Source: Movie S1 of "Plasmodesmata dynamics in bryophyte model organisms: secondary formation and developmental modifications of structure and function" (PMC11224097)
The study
The authors compare plasmodesmata, the channels that connect neighbouring plant cells, in young and mature tissues of a hornwort, a moss and a liverwort. They use electron microscopy and, in the moss Physcomitrium patens, photobleaching (FRAP) tests with fluorescent tracers of different sizes.

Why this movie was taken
It is the test with the small tracer in a mature phyllid (moss leaf) of a wild-type gametophore. The plant was stained with CFDA, which yields fluorescent carboxyfluorescein (CF, 376 Da; green), and kept overnight in water in the dark. Single confocal view. The arrow marks a cell bleached with the laser for 15 frames (about 10 s) after the 'pre bleach' image. The asterisk marks a nearby cell that had been bleached 10:30 min earlier with the same laser settings, but for 60 frames (about 40 s). Time is printed as min:s, up to 11:04. Scale bar 58 µm.

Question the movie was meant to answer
Does the CF fluorescence of the bleached cells change after bleaching, and if so, when, and what happens in the surrounding cells?

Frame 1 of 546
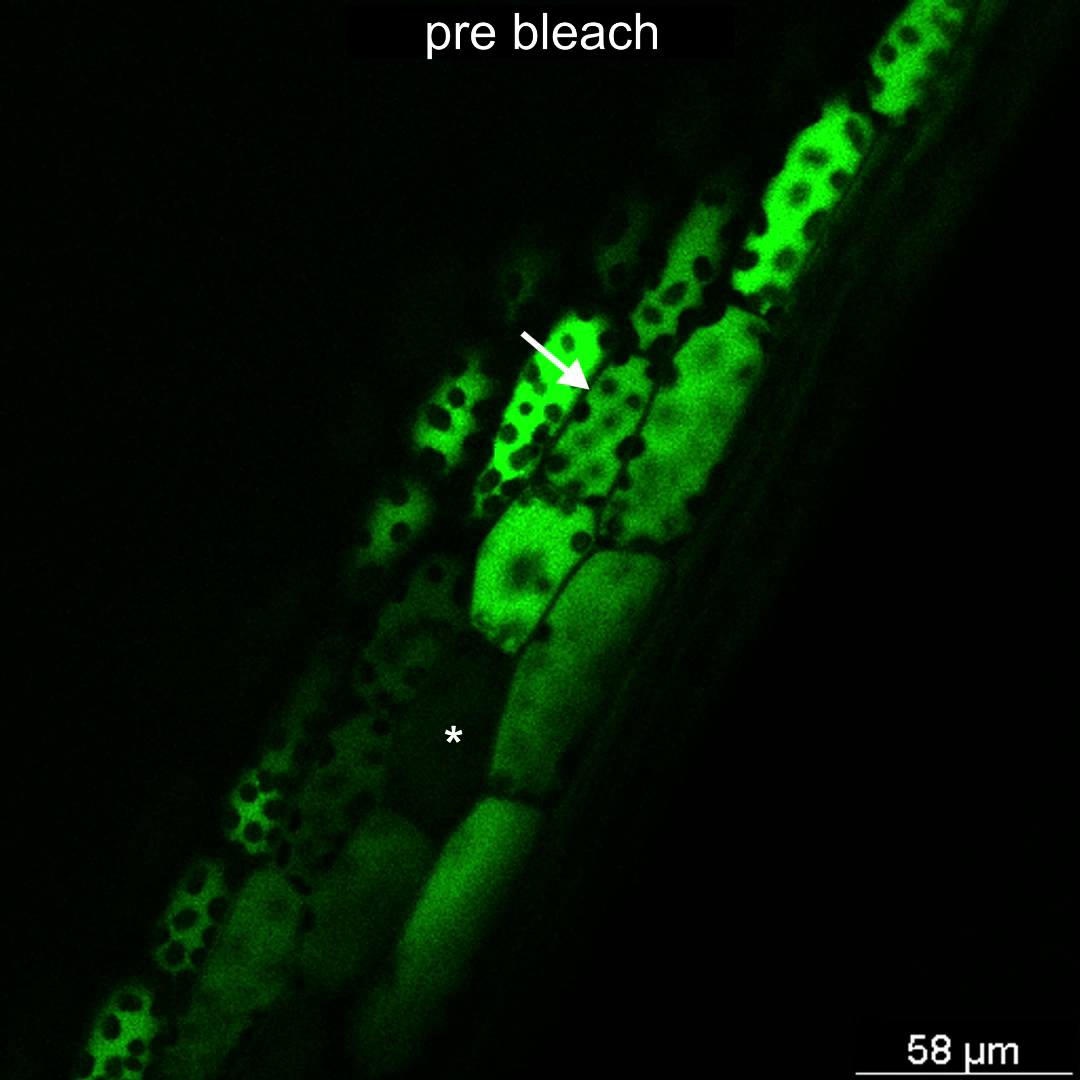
This is a mature moss phyllid, mostly a sheet one cell thick, whose cells are separated by walls but can be joined through plasmodesmata. CFDA enters cells uncharged; esterases cleave it to charged CF, which crosses membranes poorly. CF that leaves a cell for its neighbour should therefore travel mainly through these channels. Bleaching destroys fluorescence in one cell, so any return would report intact CF arriving from neighbours, and paired dimming next door would support that route.

The cells have retained CF overnight, which suggests intact membranes. Chloroplasts exclude the dye and appear as round dark gaps. Elsewhere CF fills nearly the whole cell interior, so much of it probably sits in the vacuole; in onion cells, anion transporters slowly pump CF there (PMC6963288). Vacuolar CF would have to cross the tonoplast before it could reach plasmodesmata.

Adjacent cells hold very different amounts. The arrowed cell is moderately bright; the inner lateral neighbour is much brighter, and so is the intermediate cell that separates it from the asterisked cell. An outer lateral neighbour lies toward long, narrow, weakly loaded cells (margin or midrib), end to end with the cell flanking the asterisked one. Such steps suggest slow exchange or vacuolar trapping, although uneven loading and focal depth also contribute. The asterisked cell is dim beside brighter cells about ten minutes after its longer bleach, so it has not refilled to their level. Either its connections are restrictive, or the dye is not available to them, or the heavier laser dose has impaired the cell.

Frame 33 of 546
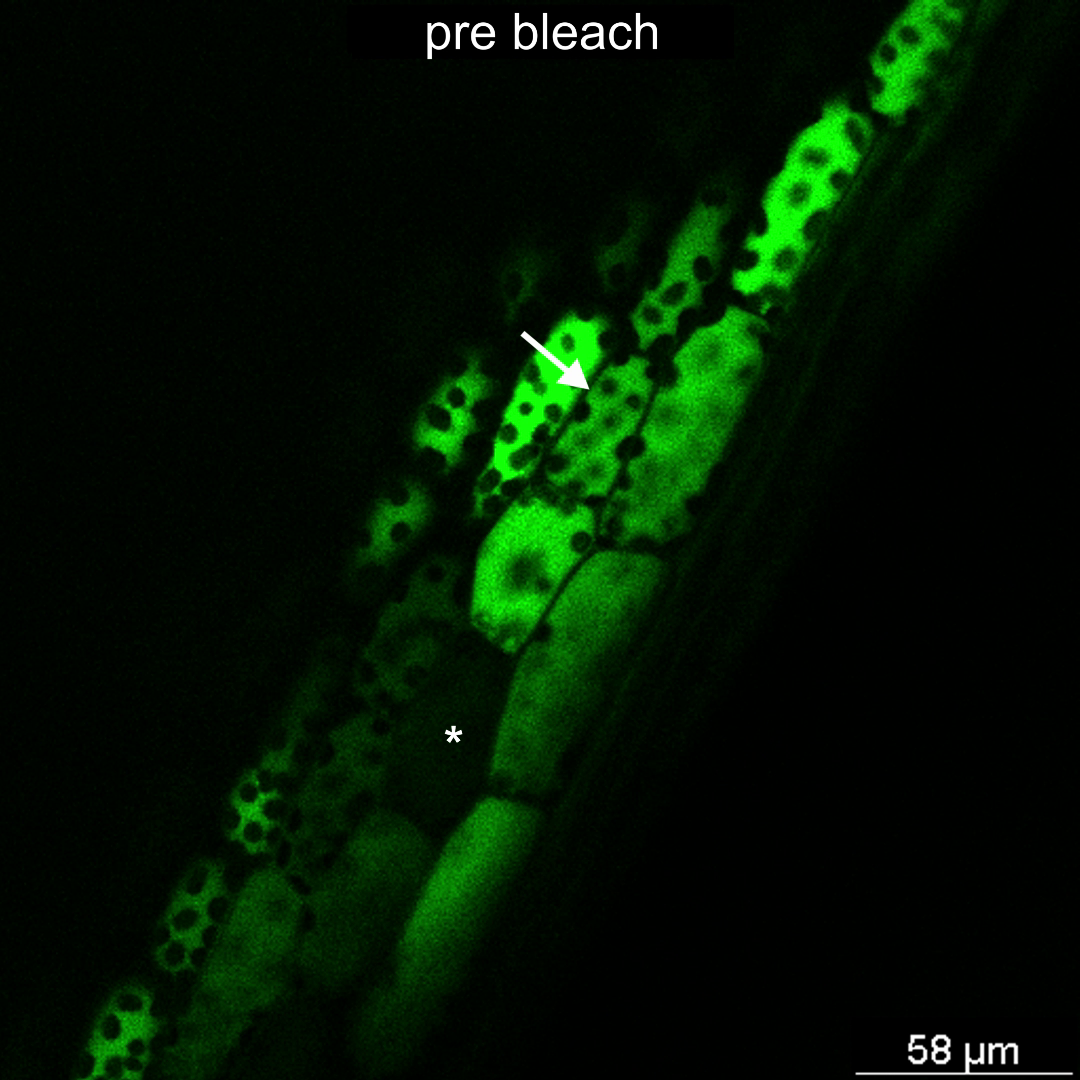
The cells show no change: the arrowed cell still holds its CF before bleaching, the asterisked cell is still nearly dark, and the brightness steps between neighbours are the same. This whole "pre bleach" stretch is one held image, so its constancy is not evidence that CF stays put or that the cells are isolated. It only sets the baseline against which the arrowed cell and its neighbours can be compared.

The asterisked cell holds a weak, even signal, above the surrounding background but below every cell touching it. Its brightness just after its own bleach is not shown, so this could be dye that survived the bleach or a small, partial recovery.

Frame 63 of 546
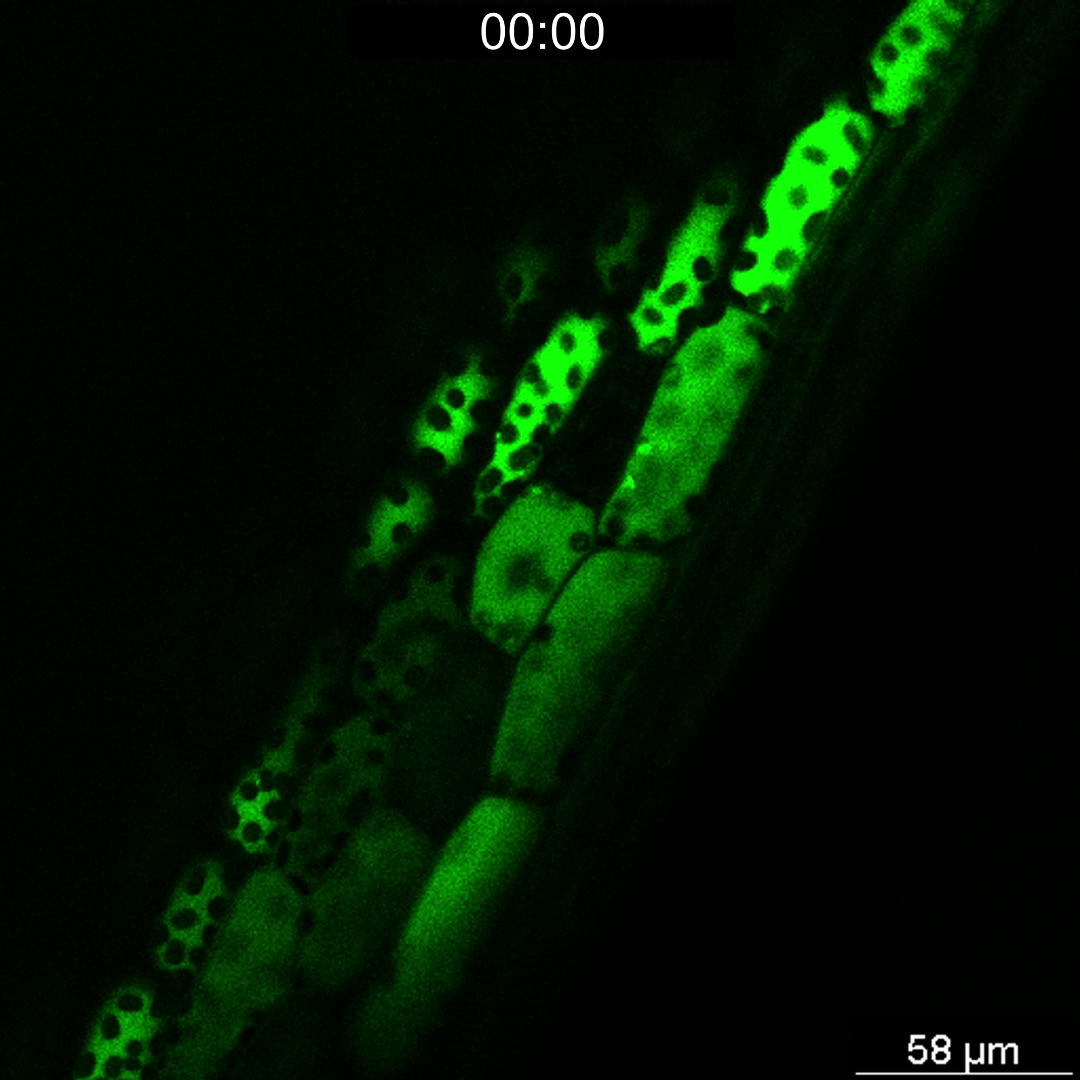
The bleach has removed almost all visible CF from the arrowed cell, vacuolar dye included: well over nine tenths of its signal is gone at 00:00, while its borders with brighter neighbours stay sharp. The asterisked cell remains dark.

The surroundings also respond. The intermediate cell loses about a third of its signal throughout, and the inner lateral neighbour dims a little. The end neighbour, at the far end from the asterisked cell, brightens by about 70%, and several cells on that side brighten slightly; the flanking cell and those further along from it hardly change. The dimming could mean CF moved into the target and was destroyed there, but stray bleaching would look the same. Brightening does not fit simple loss to the target; CF displaced from the target, a pH rise (CF shines brighter at higher pH) or a small depth change are possible.

The neighbours' CF now reaches right up to some shared walls where chloroplasts had left dark gaps, and small bright spots line the outer lateral neighbour's border. The walls themselves do not clearly move, so chloroplast shifts, a depth change or a slight turgor loss in the target are all possible. Laser injury remains open; a missing recovery could then reflect damage or wound-induced plasmodesmal closure, not only the normal permeability of mature tissue.

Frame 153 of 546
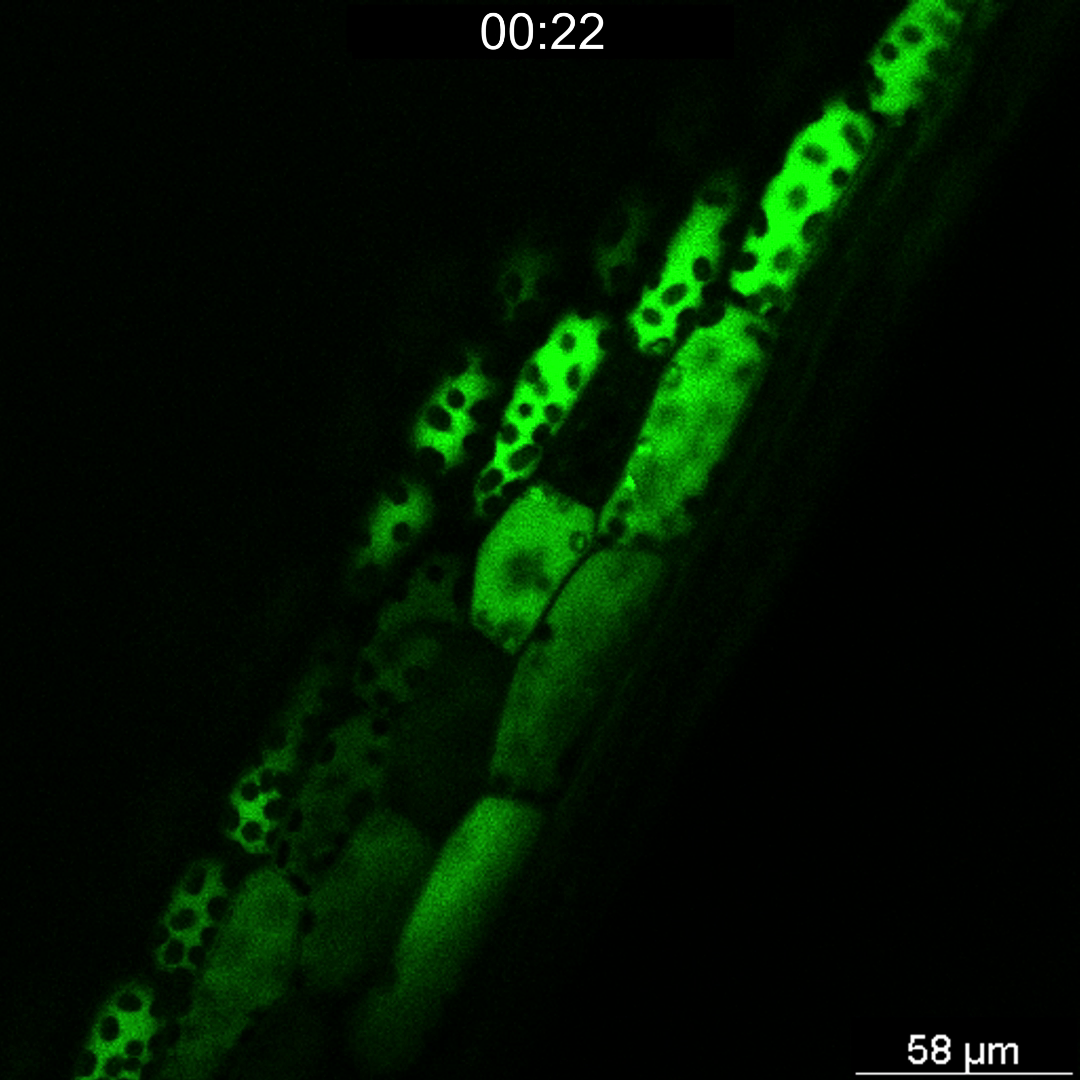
The bleached cell gains almost no CF in its first 22 s: its interior rises by only a few percent of its earlier signal, with no glow spreading inward from any border, even though brighter cells lie against it. CF is small enough to spread across a cell within seconds in water, so diffusion inside the cell is probably not the limit. The slow step is more likely crossing the walls, or leaving the neighbours' vacuoles. Still, 22 s is early for CF to cross mature walls.

The intermediate cell behaves differently: it recovers at once and evenly, regaining about two fifths of what it lost at the bleach. Intact CF may be mixing in from parts of that cell above or below the bleached depth, or entering through its other walls; either way it shows no continuing drain into the target and no lag of its own.

The outer lateral neighbour brightens by nearly a tenth and keeps its bright border spots. The flanking cell, end to end with it, dims by about 15%, although the asterisked cell beside it gains nothing. CF may be moving between these two long cells, but depth or pH could also change their signals.

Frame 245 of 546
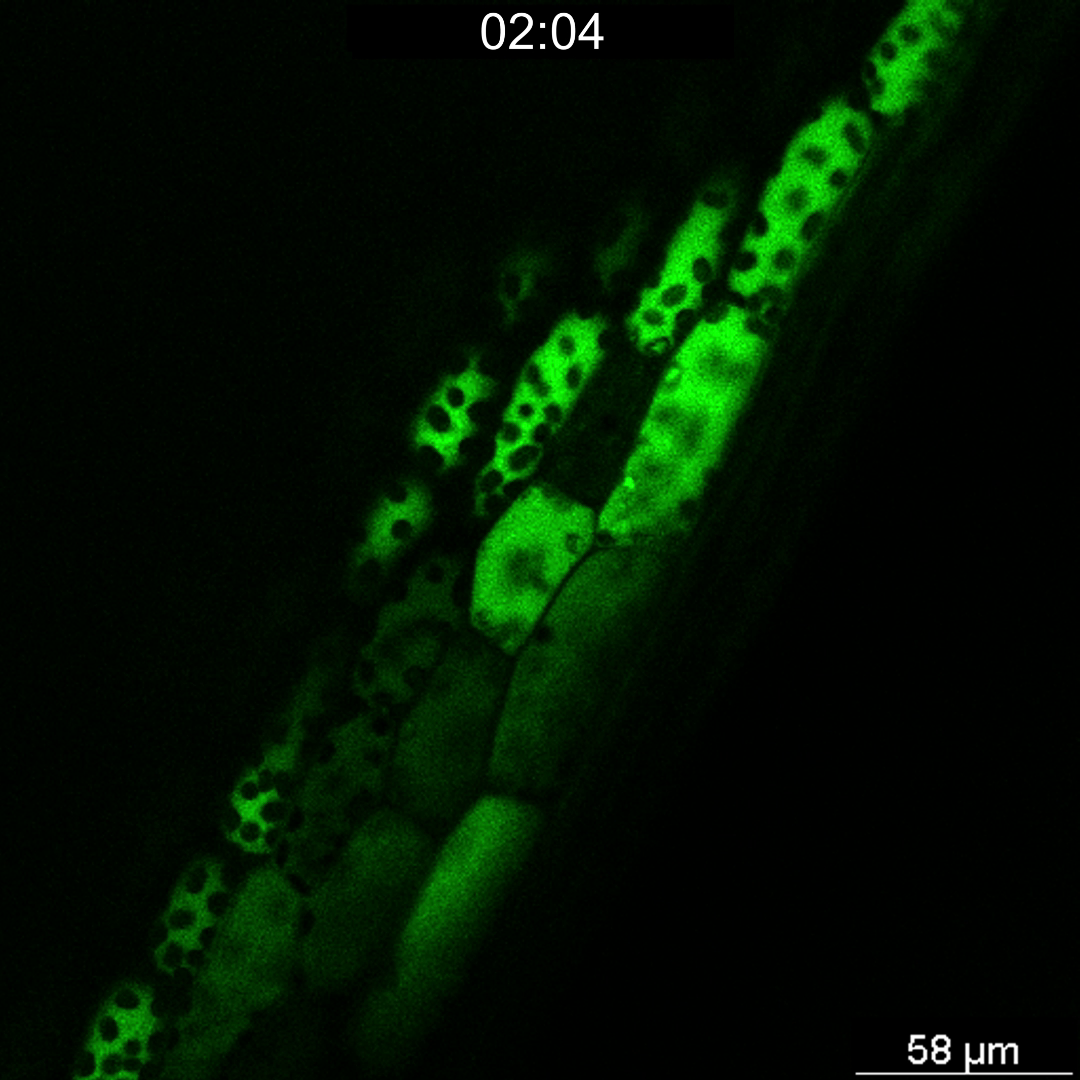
The arrowed cell has still not refilled two minutes after its bleach. Its interior has gained a faint, even haze, about a tenth of its earlier signal, with no gradient from its bright borders, so any CF delivery is very slow. The intermediate cell, in contrast, had regained about half of its loss by 00:53 and then levels off.

The asterisked cell does change: it stays flat until 01:04, then by 02:04 glows weakly and evenly across its interior, so the heavier bleach did not destroy its ability to hold dye. The flanking cell alongside dims, which could mean CF is passing between them through plasmodesmata. But the flanking cell had already lost about a third of its signal by 01:04, before the asterisked cell gained any, while the outer lateral neighbour, which touches its end, brightened. Some of its CF may therefore have gone there instead.

Bright cells further from the asterisked cell dim as well, and chloroplast patterns change in the outer lateral neighbour, so a small depth change may contribute. The dim cells on the other side of the asterisked cell stay constant, however, which argues against a general focal shift. The outer lateral neighbour's brightening argues against it steadily draining into the arrowed cell.

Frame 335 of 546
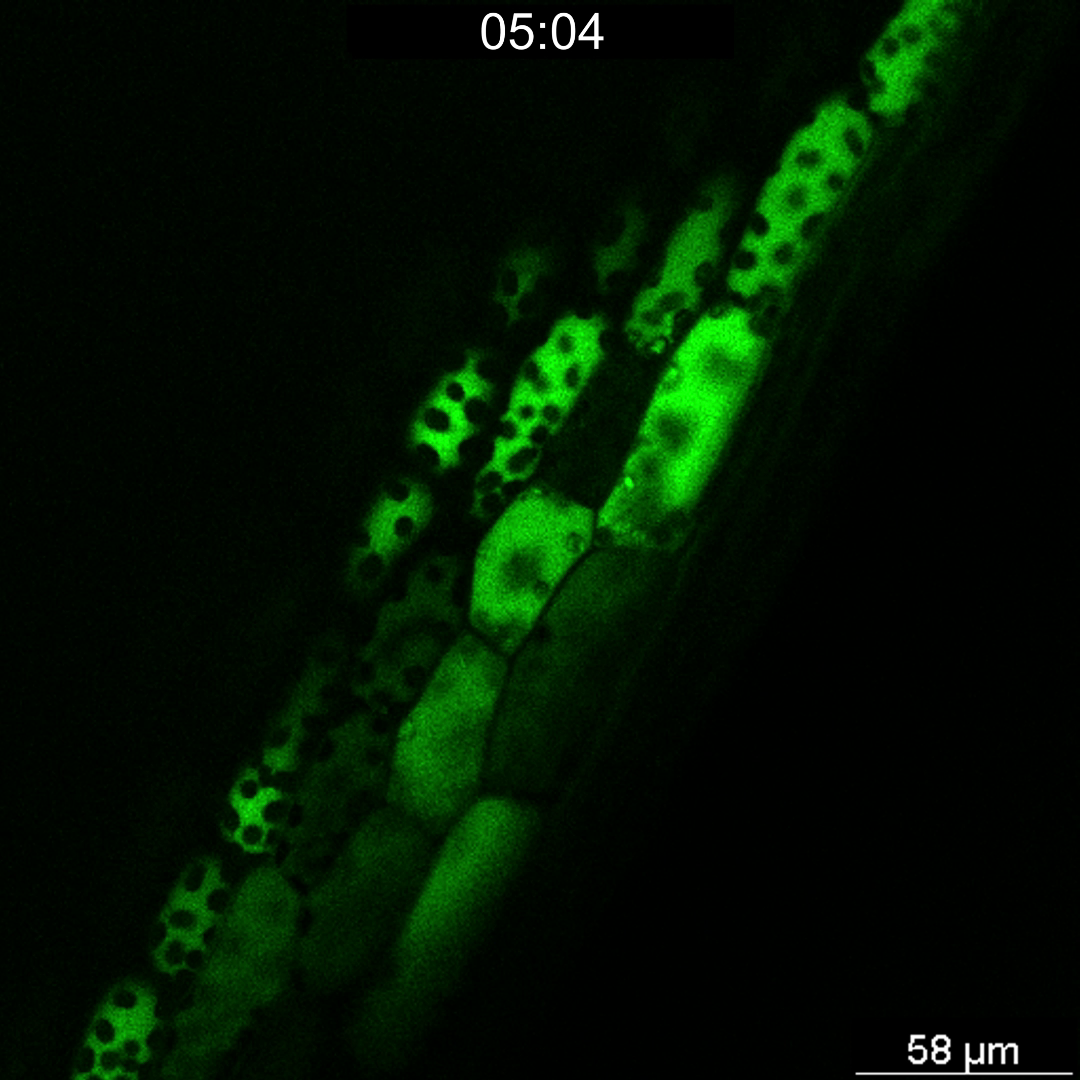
The asterisked cell is now clearly regaining CF, about 15 min after its own bleach. Its interior brightens evenly and by a nearly equal amount each minute, while the flanking cell alongside keeps dimming. It overtakes the flanking cell between 02:04 and 03:04, and by 05:04 is more than twice as bright. Chloroplast outlines in several nearby cells hardly move and the dim cells beside it stay constant, so a focal shift becomes less likely, and CF transfer through plasmodesmata gains support.

Passive exchange with the flanking cell alone should stop once concentrations match, though. The overshoot suggests a further source, perhaps the brighter intermediate cell, although that cell stays level, or unequal vacuole depth or pH that makes brightness a poor measure of concentration. The late onset suggests a restriction that eased, possibly wound-closed plasmodesmata reopening, but this is a guess.

The arrowed cell stays dark despite its shorter bleach; its faint haze has stopped rising, so the small early gain was not the start of a steady refill. Its outer lateral neighbour brightens slightly further as its interior pattern changes, so that cell shows no net loss to it. The end neighbour dims by about a third, without any matching gain in the arrowed cell.

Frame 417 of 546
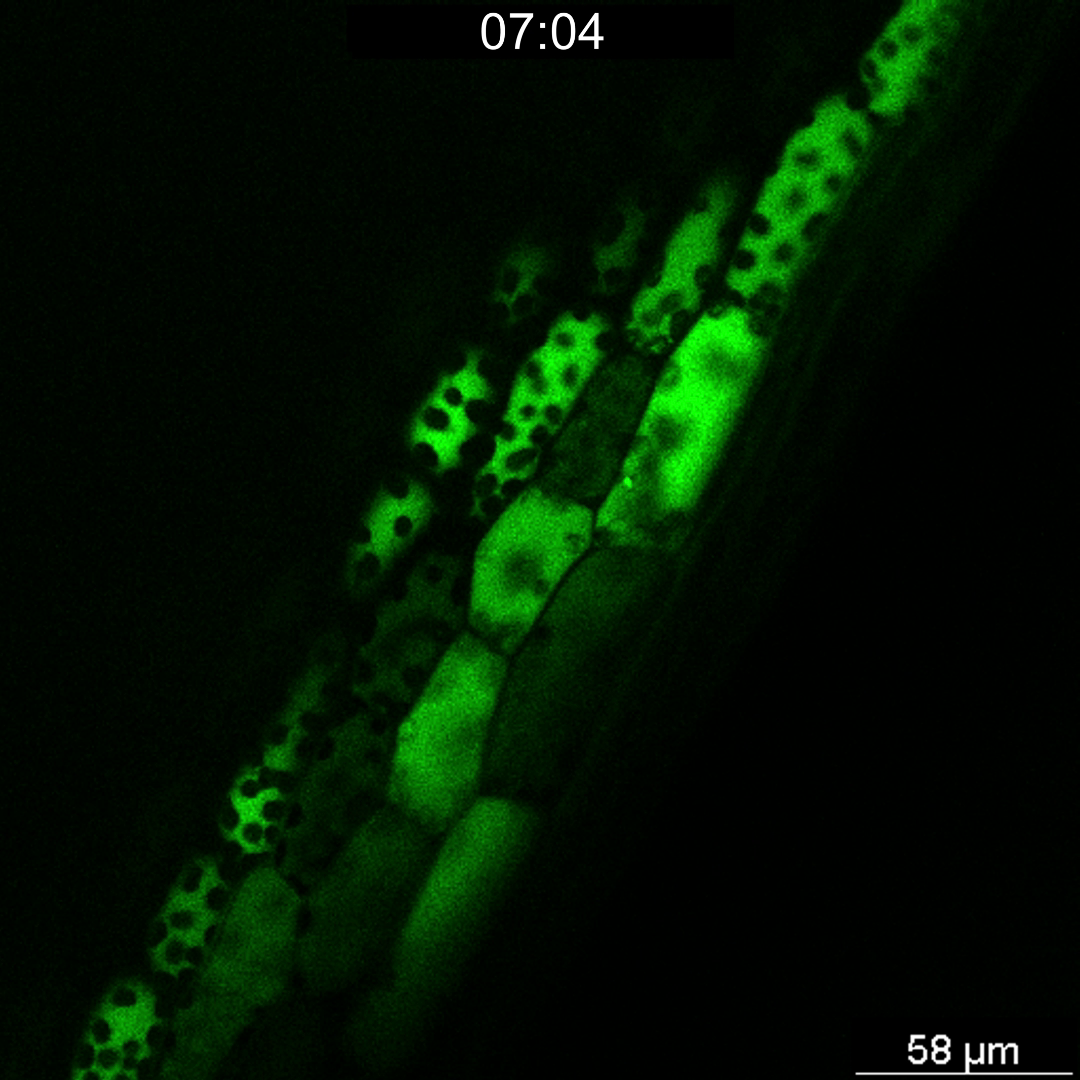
The arrowed cell has begun to regain CF: at 06:04 it still shows only its unchanging haze, and by 07:04 a weak glow fills its interior from wall to wall. Chloroplast outlines in the adjoining cells stay in place, so a general focal shift is unlikely. Through steadily open plasmodesmata, CF influx should be fastest just after bleaching, when the gradient is steepest. A flat stretch from about two to six minutes followed by a sudden rise instead suggests a block that eased.

The intermediate cell, level since 02:04, dims by nearly a tenth in the same step. The asterisked cell on its other side fills no faster than before, so this paired loss makes the intermediate cell the best candidate donor. The inner lateral neighbour, which has been dimming since the bleach, may also contribute. One paired step cannot prove transfer.

The asterisked cell showed the same delayed onset about 12 min after a fourfold longer bleach and is still brightening. The longer delay after the heavier dose fits laser-induced plasmodesmal closure followed by reopening, though two cells cannot establish this, and recovering turgor or pH could contribute. The flanking cell changes little now, which hints that the asterisked cell is also supplied from elsewhere.

